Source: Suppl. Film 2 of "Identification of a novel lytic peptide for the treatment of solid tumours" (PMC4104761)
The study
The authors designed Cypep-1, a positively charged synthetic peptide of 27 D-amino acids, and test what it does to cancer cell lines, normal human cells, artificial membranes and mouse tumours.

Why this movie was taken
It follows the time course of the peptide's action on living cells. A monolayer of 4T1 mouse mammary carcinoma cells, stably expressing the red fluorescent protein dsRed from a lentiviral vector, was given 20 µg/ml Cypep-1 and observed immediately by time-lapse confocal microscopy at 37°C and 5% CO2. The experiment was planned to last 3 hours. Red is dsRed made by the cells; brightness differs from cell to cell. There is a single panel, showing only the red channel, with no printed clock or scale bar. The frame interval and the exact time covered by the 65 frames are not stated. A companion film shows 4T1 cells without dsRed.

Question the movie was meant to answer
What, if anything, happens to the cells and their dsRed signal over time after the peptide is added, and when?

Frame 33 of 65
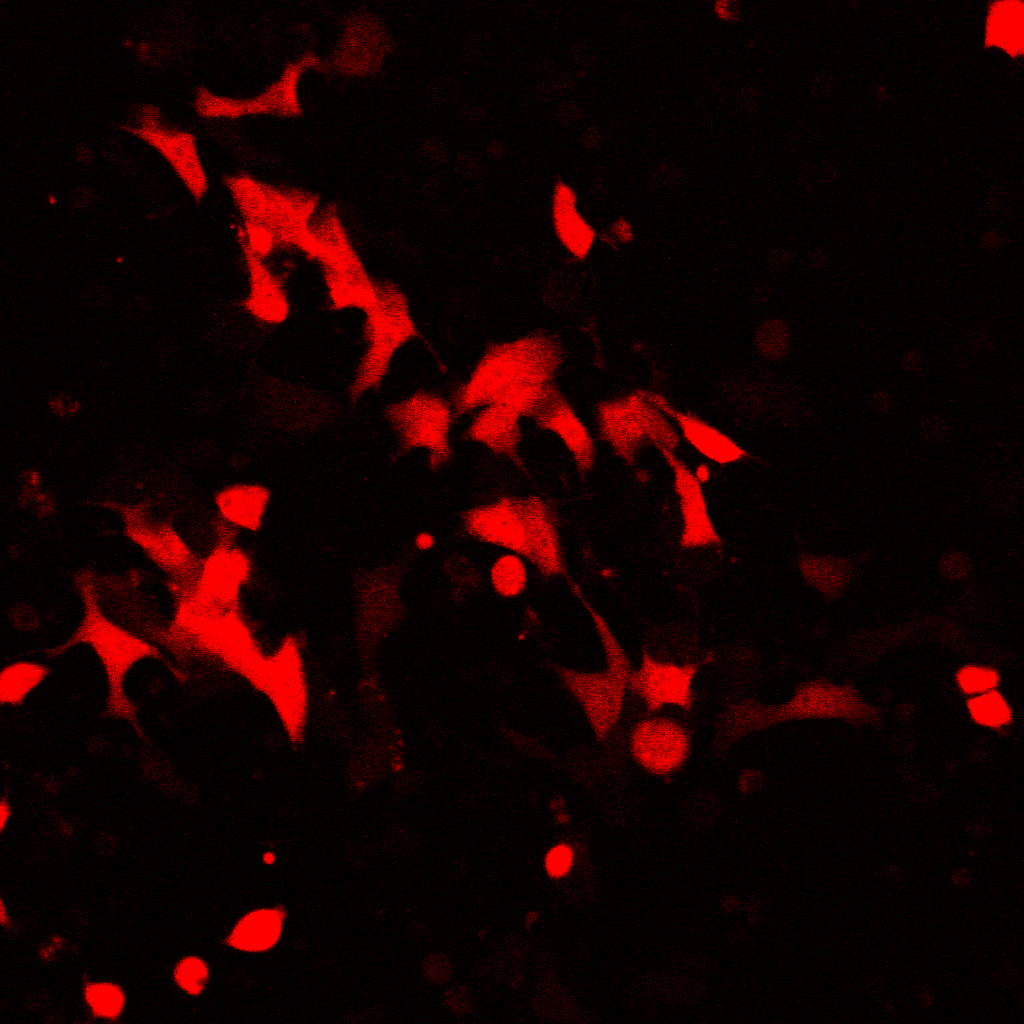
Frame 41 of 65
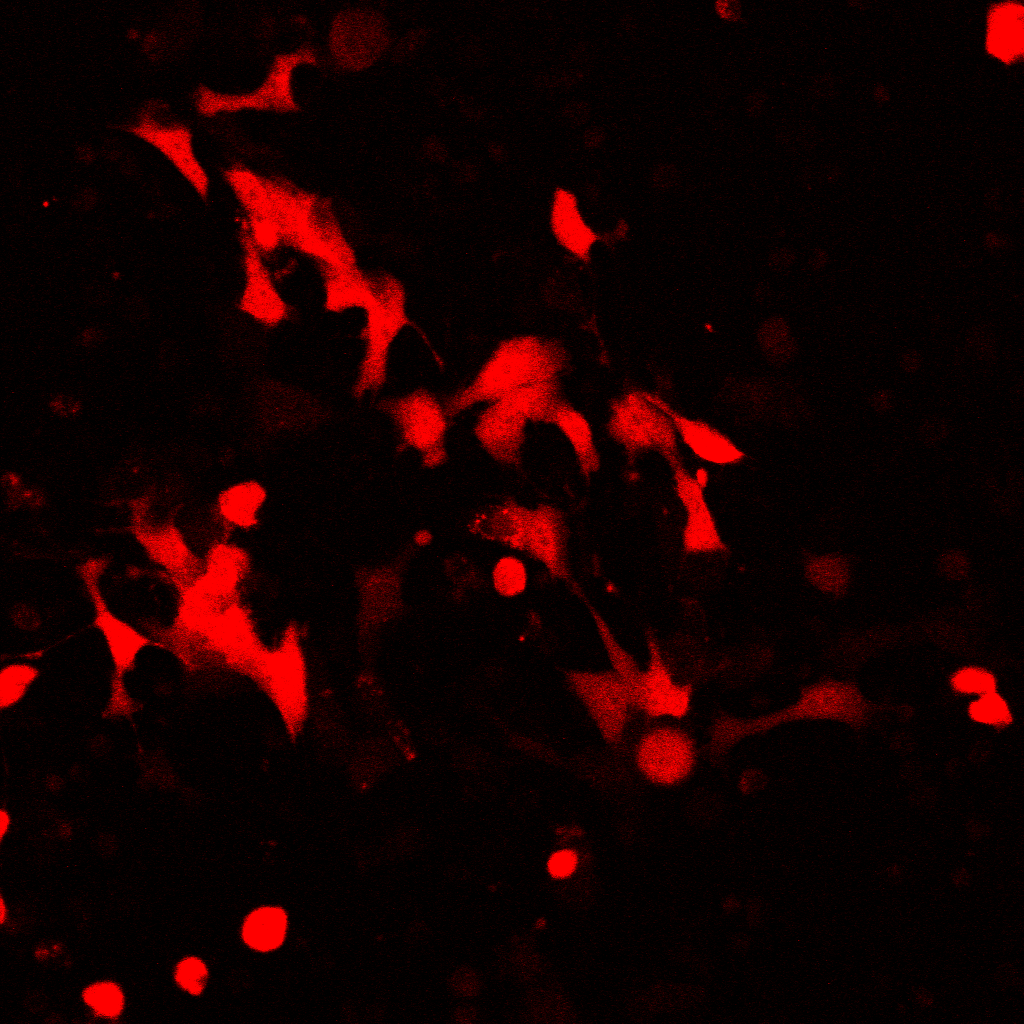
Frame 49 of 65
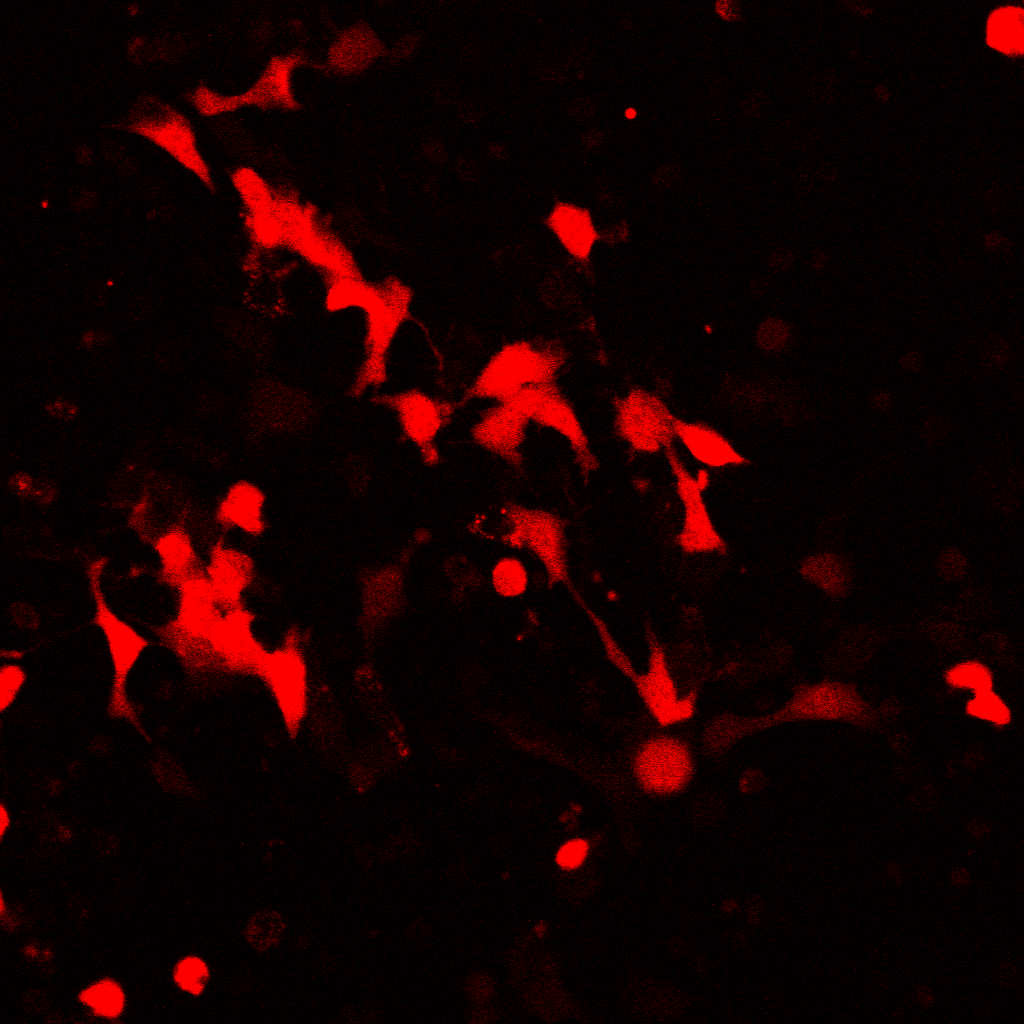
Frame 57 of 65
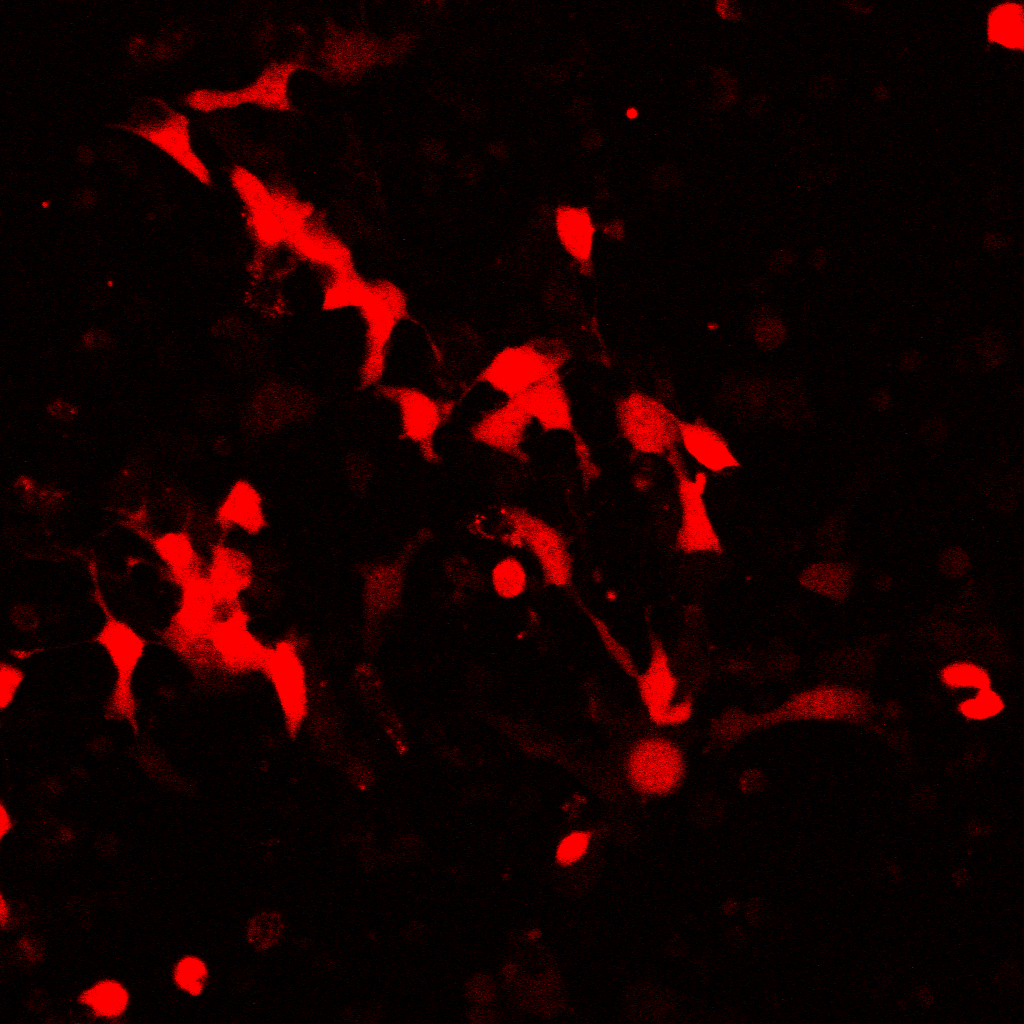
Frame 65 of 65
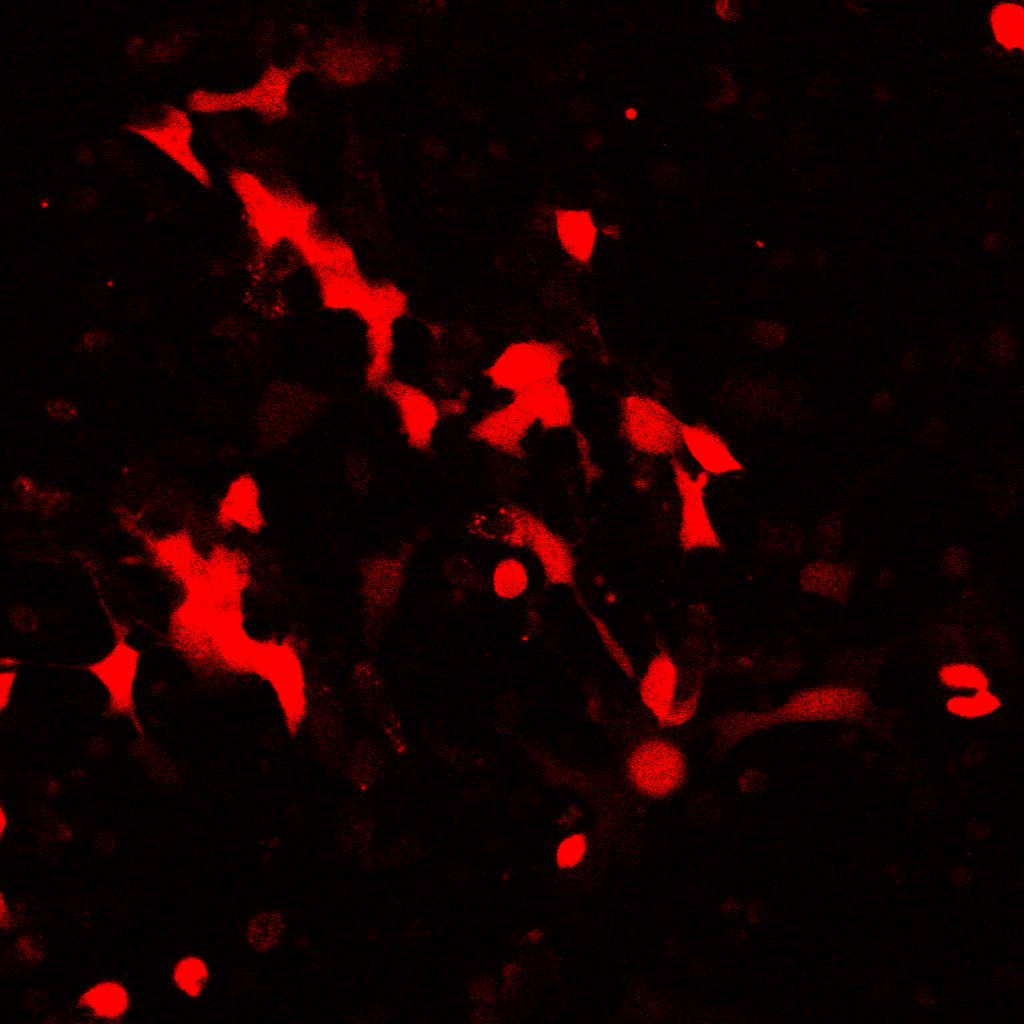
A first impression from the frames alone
A fragment outlives its apparent parent cell, then fades gradually and ends at the tip of the dim cell's process. Seen: a small bright bead appears by about frame 29 where the central cell's process had been. It stays filled when that cell empties at frame 35, fades stepwise over roughly frames 37-48, and later looks like the dim end of an arc running to the dim elongated cell. Inference: bead and parent were no longer cytoplasmically continuous at lysis, so the process had pinched off and resealed. The slow fade contrasts with whole-cell emptying in one or two frames. It could reflect small leaks, swelling and dilution, focus drift, or docking, fusion or uptake by the dim cell. Fragments without a cell body may fail differently from whole cells.

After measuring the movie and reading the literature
One bead outlives its bursting cell, fading slowly
In one event, a small bead swelled on the thread left by a retracting cancer cell under peptide attack, and when that cell burst the bead kept its red protein and lost it smoothly over about 20 frames, for a reason this film cannot settle.

This rests on one bead in one field. The tests that would settle its mechanism (z-stack, membrane dye, cutting the thread) cannot be run on this file, and no thread was detectable after the parent burst.

As the bright central cell withdrew, it left a thin thread reaching the arc of a dim neighbour, and in frame 29 a bead formed on it. The bead's signal rose 5.4-fold in five frames. The dim neighbour is several times less bright, so the bright cell is the likelier source. A red link between them was above background in frames 29-31, doubtful in 32-34 and absent later, and it was weakening while the bead grew. The thread's window had held about as much signal in frame 21, so part of the growth could be local material or a change in height.

Between frames 34 and 35 the bright cell's left part emptied. The bead stopped filling, was still full in frame 35, then faded. The reader called this stepwise over 37-48; it is a smooth exponential from 35/36, time constant 9.0 frames, R2 0.999, at nearly constant diameter. Two of two whole cells timed emptied in one or two frames, and one free body of the same size vanished in one frame. A stable bright spot elsewhere argues against bleaching, although one of three dim reference cells fell.

The observation stands with corrected timing. The reader's inference, that the thread had already pinched off and resealed, is neither shown nor excluded. A thread left open to the burst cell, or a small leak in the bead's membrane, would fit equally well. Against all of these, a lobe elsewhere dimmed slowly beside a cell that stayed filled. Fusion with the dim neighbour is less likely but not excluded: its arc brightens during the fade, yet its gain is under half the loss.

The companion film is the same field in transmitted light, so there is no repeat and no control. Figure 3C arrows this parent but not the bead, and the passages read describe only abrupt leakage. 

Cytoplasm-filled beads on retraction fibres that later rupture or are taken up are known as migrasomes, and tension-driven beading of tubes is known. What remains new is one emptying curve of such a bead after peptide lysis of its parent; my searches were limited.

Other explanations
1. Sealed before frame 35, later slowly permeabilised by peptide: the first reader's reading (about 23%). For: the bead did not empty with its parent; thread not reliably detected by 32-34. Against: filling stops and loss starts within about one frame of parent lysis, which would be coincidence (but n = 1).
2. Fusion with or uptake by the dim cell (about 13%). For: bead sits at the arc tip; the arc rises from about 15 (frame 39) to about 31 (frame 59), during the fade; dim-cell total is flat at 148-151 thousand in frames 29-33 and then reaches 166 at frame 56. Against: that gain (about 16) is under half of the 41 thousand lost; core brightness rises mainly before the fade (42.8 at frame 23, 54.6 at 35, 59 at 55); 2 of 3 other dim cells also brighten or hold. One optical slice cannot close the budget.
3. Bead leaving the optical slice (about 7%). Against: near-constant diameter, smooth exponential, neighbours sharp. Not excluded without z-stack.
4. Swelling and dilution (about 1%). Against: no size increase, and integrated signal falls about sixfold.
5. Photobleaching (about 1%). Against: the (54,190) spot is stable, though 1 of 3 dim references falls.

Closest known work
Nearest opened: PMC7617726 (passages), a migrasome review: swellings on retraction fibres collect cytoplasm, the fibres break, the beads stay intact for hours, rupture or are taken up. Same: cytoplasm-filled bead on a retraction thread. Different: normal migration, no parent lysis. Left as new: one measured emptying curve of such a bead after its parent is lysed by a peptide.
PMC4104761 (opened, source): abrupt whole-cell leakage; parent arrowed, bead not described.
PMC9950420 (opened, passages): raised tension makes membrane tubes swell into beads; no lysis or content loss in the passages read.
PMC4741498 (opened, passages): cationic peptide LTX-315, rapid rounding and extrusion of content; no fragment kinetics in the passages read.
Abstract only: PMC7018976 (beaded nanotubes, model), PMC9786993 (migrasomes release content by rupture or leakage), PMC6294780 and PMC10611922 (pyroptosis before rupture; corpses retaining organelles).

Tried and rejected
Needed tests that could not be run here: z-stack, membrane dye, thread cutting or photobleaching, peptide-free control, second field. Thread test from frame 35 on: no signal above background (p = 0.09-0.34), which does not support an open thread; expected signal may also be below the noise. Transmitted light: retracting margin, dark granules at the parent's edge from about frame 29 and a widening gap, but no resolvable bead boundary. Search for other slow faders: lobe at (630,245), ambiguous, may be withdrawing into its neighbour. Pixel fall-time list is dominated by cell movement and not used. The one-frame loss at (268,858) leaves faint residue, so bursting is likelier than floating off but unproved. Whole-frame check found no repeated frames. Literature searches for fragment retention after lysis gave no direct match.

